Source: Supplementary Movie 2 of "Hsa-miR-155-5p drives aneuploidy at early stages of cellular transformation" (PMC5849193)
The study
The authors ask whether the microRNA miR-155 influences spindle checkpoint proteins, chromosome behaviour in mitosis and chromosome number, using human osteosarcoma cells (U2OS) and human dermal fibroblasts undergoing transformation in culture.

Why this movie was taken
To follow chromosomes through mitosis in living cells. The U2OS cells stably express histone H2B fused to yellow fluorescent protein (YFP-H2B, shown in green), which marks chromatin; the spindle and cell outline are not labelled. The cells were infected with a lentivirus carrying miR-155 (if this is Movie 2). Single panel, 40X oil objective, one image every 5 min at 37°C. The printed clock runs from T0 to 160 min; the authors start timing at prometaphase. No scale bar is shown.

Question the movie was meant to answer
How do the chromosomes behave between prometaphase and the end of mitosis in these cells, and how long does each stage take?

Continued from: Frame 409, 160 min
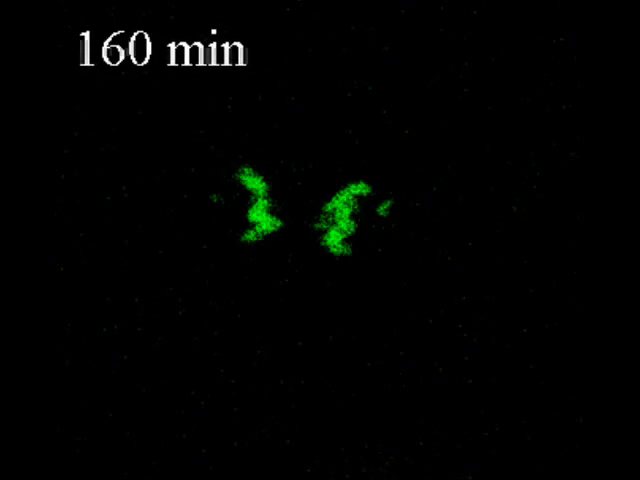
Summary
A dividing cell captures its chromosomes on spindle microtubules, brings them to an equator and restrains the APC/C until kinetochores are properly attached; sister chromatids then separate. In this U2OS cell, YFP-H2B showed condensed chromosomes in scattered, unequal masses at T0, which were reshuffled through 15 min. They shared one axis by 20 min and narrowed into a ragged plate at 35–45 min, which fits congression on a mainly bipolar spindle. The plate then loosened at 50–55 min and kept rearranging and turning for over an hour, probably through chromosome oscillation, spindle rocking and focus shifts. An outlying piece, first a faint smudge at 35 min, was seen from 45 to 60 min; two small bodies appeared at 125 min at the same distance from the plate on the same flank, so chromatin may have stayed near one pole unseen. The plate loosened at 145 min, split unevenly at 150 and formed two sets by 155. At 160 min the sets were about half as far apart again, with small pieces beyond both. The long hold suggests restrained APC/C, probably through checkpoint signalling, though the movie shows neither directly.

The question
The movie answers this partly. The chromosomes congressed slowly, held an irregular plate and segregated into two sets of similar visible size, with stragglers. Scattered prometaphase lasted about 35 min (T0 to 35 min). The plate stage lasted roughly 105–110 min, although its start is uncertain because alignment was never clean (80 and 125 min). Sister separation began at 145–150 min and was clear at 155 and 160 min. The recording ends in late anaphase, so anaphase's full length, telophase and mitotic exit are not measured.

The study's companion movie gives some comparison. One of its cells went from a ring-like prometaphase to a plate by about 15 min, with a few late chromosomes close by until about 55 min, and separated its sisters between 90 and 95 min; the other held a tight plate from T0 and separated at 60–65 min. Neither left visible pieces beyond its sets. The cell here was slower and less clean, but long metaphases occur in both movies, so imaging stress may add to the wait. With so few cells and an unconfirmed condition, this cannot show that miR-155 caused the delay or the stragglers.

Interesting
First, small bodies lay beyond both chromosome sets during anaphase, at equal distances from the spindle midpoint. They could be unaligned chromosomes left near the poles, acentric fragments or vesicles. I am moderately confident that at least one is chromatin, because it became a compact rod by 160 min and chromatin had been seen at that site from 35–60 min, but the hollow look at 125 min is unexplained. Z-stacks with CENP-A and Mad2 labels, followed into G1 for micronuclei, would test this.

Second, the plate loosened repeatedly after its first tightening. Weak or faulty kinetochore attachments, or cohesion fatigue late in the hold, could explain this; confidence is low because a single optical section may mislead. Tracking sister kinetochores in three dimensions, with Mad2 or BubR1 reporters, would separate these causes.

Third, the plate turned by about 30 degrees between 65 and 90 min, came about half way back by 100 min and most of the rest by 140 min. Unbalanced cortical dynein pulling on astral microtubules could rock the spindle; I am fairly sure of the turning, not its cause. Labelling centrosomes and membrane, then inhibiting dynein or depleting LGN, would distinguish spindle rotation from whole-cell rotation.

